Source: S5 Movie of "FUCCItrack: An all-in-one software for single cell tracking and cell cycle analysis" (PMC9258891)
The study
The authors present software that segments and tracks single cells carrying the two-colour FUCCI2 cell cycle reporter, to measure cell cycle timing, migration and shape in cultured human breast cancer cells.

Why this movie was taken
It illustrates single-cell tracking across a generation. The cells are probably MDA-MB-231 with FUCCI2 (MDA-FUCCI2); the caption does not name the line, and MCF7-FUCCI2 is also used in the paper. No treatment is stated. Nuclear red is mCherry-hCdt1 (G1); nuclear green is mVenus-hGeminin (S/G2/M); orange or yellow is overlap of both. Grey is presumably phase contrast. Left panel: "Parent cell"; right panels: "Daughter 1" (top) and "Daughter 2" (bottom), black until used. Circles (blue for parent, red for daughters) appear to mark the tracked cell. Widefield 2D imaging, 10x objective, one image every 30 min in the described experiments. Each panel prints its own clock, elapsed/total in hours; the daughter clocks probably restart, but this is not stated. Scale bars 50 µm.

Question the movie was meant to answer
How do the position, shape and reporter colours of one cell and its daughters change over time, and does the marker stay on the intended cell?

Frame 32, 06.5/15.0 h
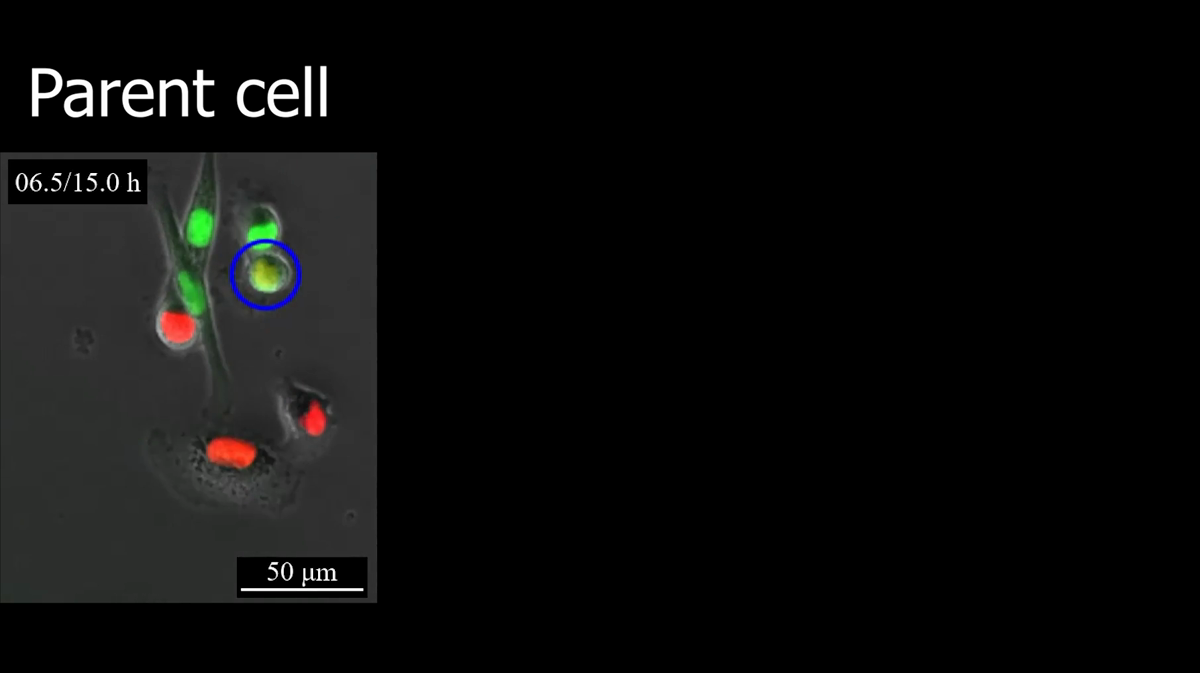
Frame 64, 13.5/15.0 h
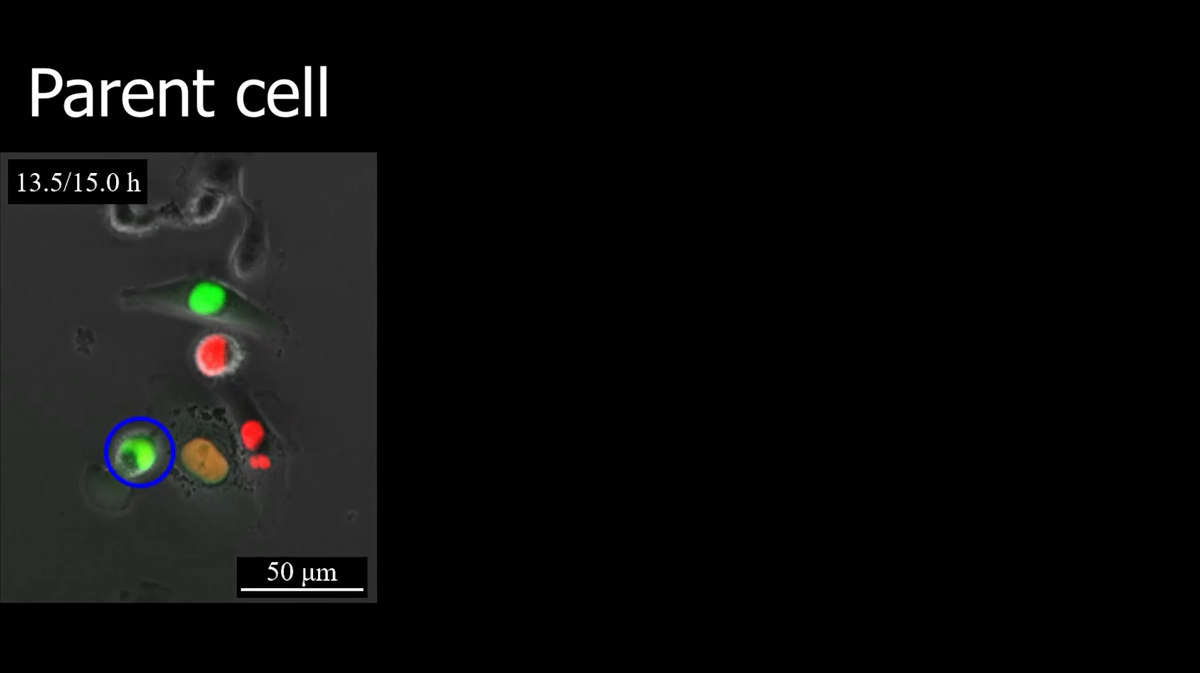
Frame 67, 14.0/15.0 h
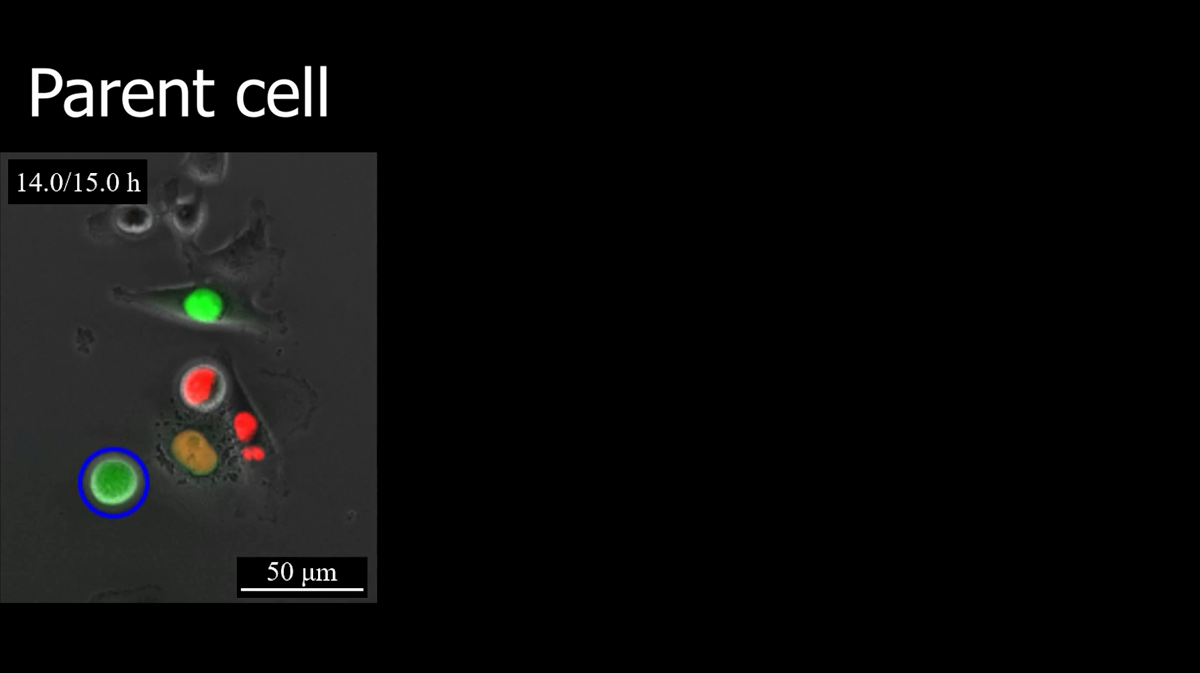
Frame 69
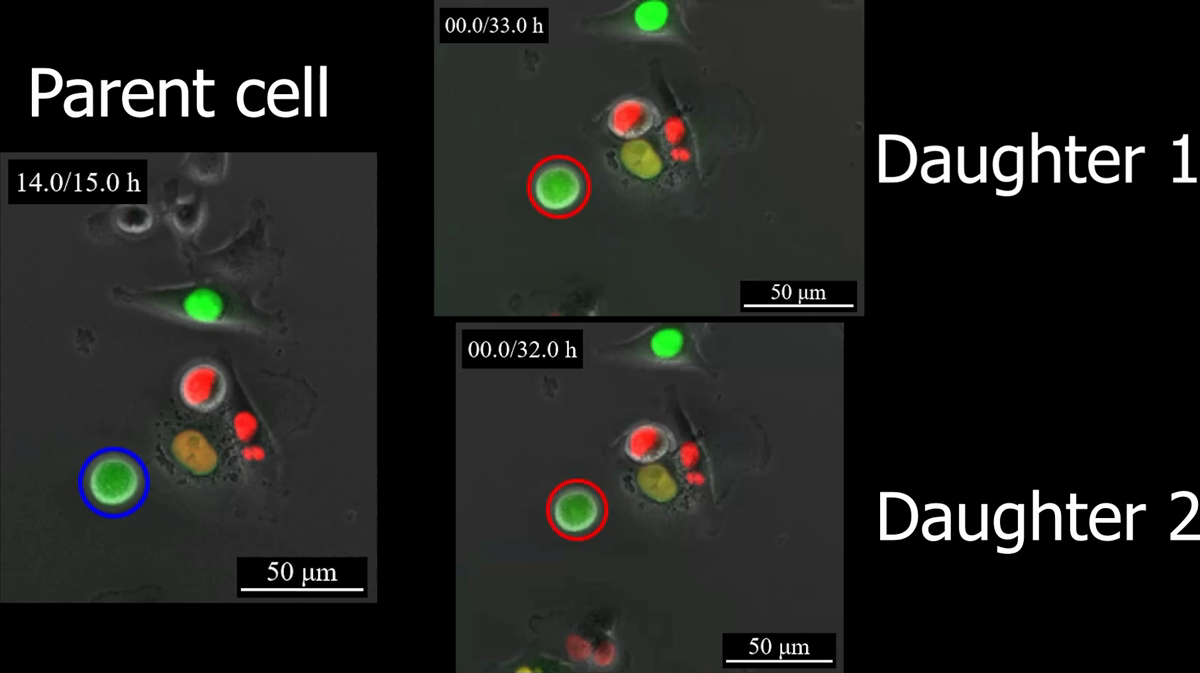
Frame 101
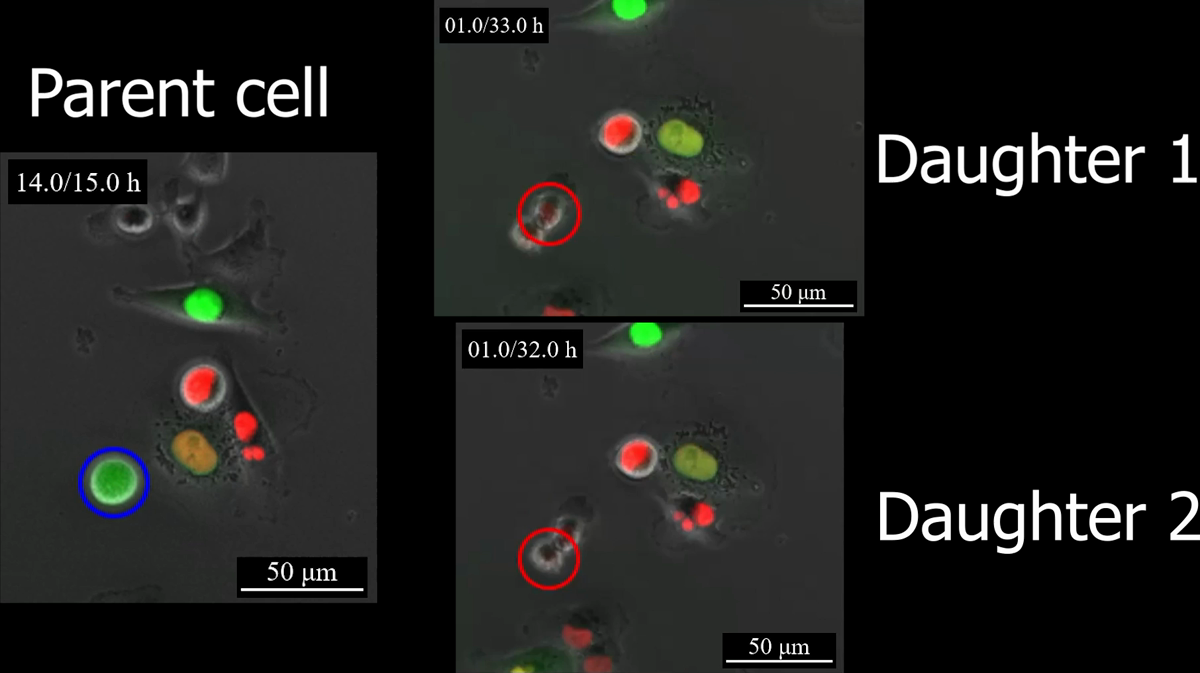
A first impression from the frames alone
A spread cell enters S, becomes hGeminin-rich, then returns to an hCdt1-dominated state without dividing. Seen: the cell starts with hCdt1 alone, gains hGeminin from about 5 h on the parent clock and is hGeminin-dominated by about 5.5 to 9.5 h on the daughter clock. Its reporter balance then runs backward smoothly, mixed at 14 to 17 h, hCdt1-rich by 20 to 21 h, and stays so to 32 h. No sphere, furrow or second nucleus appears in the sampled frames. Daughter 1 changes the opposite way in the same views, so display scaling does not explain the reversal. Known: hGeminin loss reports APC/C activity, and premature APC/C-Cdh1 activation in G2 can cause mitosis skipping in other human cells. Inference: a spontaneous mitotic skip leading to a 4N G1-like state, senescence or endoreplication, or alternatively an aborted S phase. If the line is MDA-MB-231, its mutant p53 makes the usual p53-p21 route less obvious, so the trigger would be of particular interest. The wide, granular body resembles a polyploid or senescent cell, but that is only morphology.

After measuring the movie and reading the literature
One cell resets to G1 without visible division
One large, flat cancer cell, in a culture with no stated drug, switched on the marker of cells preparing to divide, kept it for about a day, then slowly lost it and returned to the G1 colour with one large nucleus and no visible division.

One cell, once, in one movie: a large, spread, granular cell beside the tracked parent goes round the FUCCI2 colour cycle with no visible mitosis. No DNA, replication, p21 or CDK measurement exists for it, so what is shown is the colour course and the absence of division; ploidy, mechanism and trigger are untested.

I examined the displayed series, 29 parent and 65 daughter time points at 30-min steps. The cell begins hCdt1-only. hGeminin rises from about 4.5 h, reaches a plateau by 6 h of the daughter clock and falls from 182 display units at 14 h to 45 at 20 h, 16 at 23 h and 0 at 32 h, while hCdt1 rises from 43 to about 155. The display half-life is 1.5-1.8 h once unsaturated, and the separately scaled Daughter-2 view agrees. In 2 of 2 divisions measured in the same panel, hGeminin falls from 151 to below 7 in one step. Two images are obscured by another cell's mitotic sphere; the cell is unchanged on both sides. Daughter 1 moves from red to green in the same images, so rescaling cannot explain the reversal.

The best explanation is mitotic bypass from late S or G2, about 70%. The hGeminin-positive period before the fall, 22-24 h, is near the paper's median S/G2/M of 25 h. Against this, the nucleus grew only about 1.27-fold over the record (196 to 249 um2) and shrank by a fifth while hGeminin fell, and hCdt1 never cleared and began to rise before hGeminin fell. A disturbed or aborted S phase therefore remains possible. The nucleus was already large while red-only, so earlier polyploidy is possible. The cell stays red for the last ten hours; neither endocycling nor permanent arrest is shown. A dying cell lay over the nucleus at 3.5-5 h and imaging used full LED power, so 'spontaneous' is uncertain.

The paper does not report the event in its text or in Figs 2, 3 or S3; Figs 1, 4, 5 and S1, S2, S4 were not opened. No second case appeared in sampled frames of 4 other movies, 3 of them following cells that divide.

The behaviour is known. The FUCCI2 paper describes green-to-red conversion without M phase, giving 4C nuclei, in etoposide-treated mouse cells. Breast lines including MDA-MB-231 leave G2 into polyploid G0 after genotoxic drugs, and loss of mitogen or CDK4/6 activity does likewise in MCF-10A. What is left is one apparently undrugged case, worth counting in the deposited raw data, but not a new phenomenon.

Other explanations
Aborted or disturbed S phase with under-replicated DNA: about 16%. For: no DNA measurement, area not doubled, hCdt1 never cleared. Against: about 22-24 h hGeminin-positive, near the normal S/G2/M median.

Reporter-specific loss in a stressed cell without real cell cycle change: about 6%. Possible light stress (100% LED) or contact with a dying cell; not testable here.

Brief mitosis or slippage missed between 30-min images: about 4%. Against: gradual loss over many images, one nucleus, and other mitoses are caught. 12.5 and 13.0 h are obscured, but hGeminin is still near maximum at 13.5-15 h.

Identity swap with a neighbour: about 2%. Nuclear size and reporter levels agree before and after the overlap (1245 px, 78/201 versus 1193 px, 88/186).

Display scaling or bleaching: about 2%. Daughter 1 turns from red to green in the same images, the fragmented red cell stays red, and both renderings agree.

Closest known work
Nearest: PMC3277280 (opened), the FUCCI2 paper. Same: nuclei go from yellowish green to red without division or M-phase features, leaving large red nuclei with 4C DNA. Differs: mouse NMuMG cells under etoposide. Left as new: one apparently undrugged human breast cancer cell, without DNA content.

PMC12871375, preprint (opened): breast cancer lines including MDA-MB-231 leave G2 into a polyploid G0 after genotoxic drugs; endocycling and endomitosis both occur in all lines, including p53-mutant ones. Untreated MCF7 and T47D cells were tracked too; I did not find an untreated frequency in the passages read.

PMC10338338 (opened): after mitogen loss, MEK or CDK4/6 inhibition, up to 15% of post-restriction-point MCF-10A cells lose CDK2 activity, reactivate APC/C and become 4N G0-like without mitosis; the 4N state also arises in cells lacking p21, p27 and p16. Differs: perturbed cells, other reporters.

Abstracts only: PMC5177773, FUCCI imaging of paclitaxel-induced endoreplication; PMC5418196 and PMC7619399, G2 exit after DNA damage and p53/p21-dependent mitotic bypass.

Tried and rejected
The first daughter-panel tracker jumped to the fragmented red cell and circle outlines, and the second lost the cell at 12 h. Those values were discarded and the cell re-seeded by eye with contour images checked. Missed division, rescaling, bleaching and cell swap were tested and rejected as main explanations. The idea that p53 mutation makes the trigger surprising is weakened, since p53-mutant breast lines are reported to leave G2 this way under genotoxic drugs. Searches found no untreated case, but they cover only open titles and abstracts. A first script failed on a missing module.

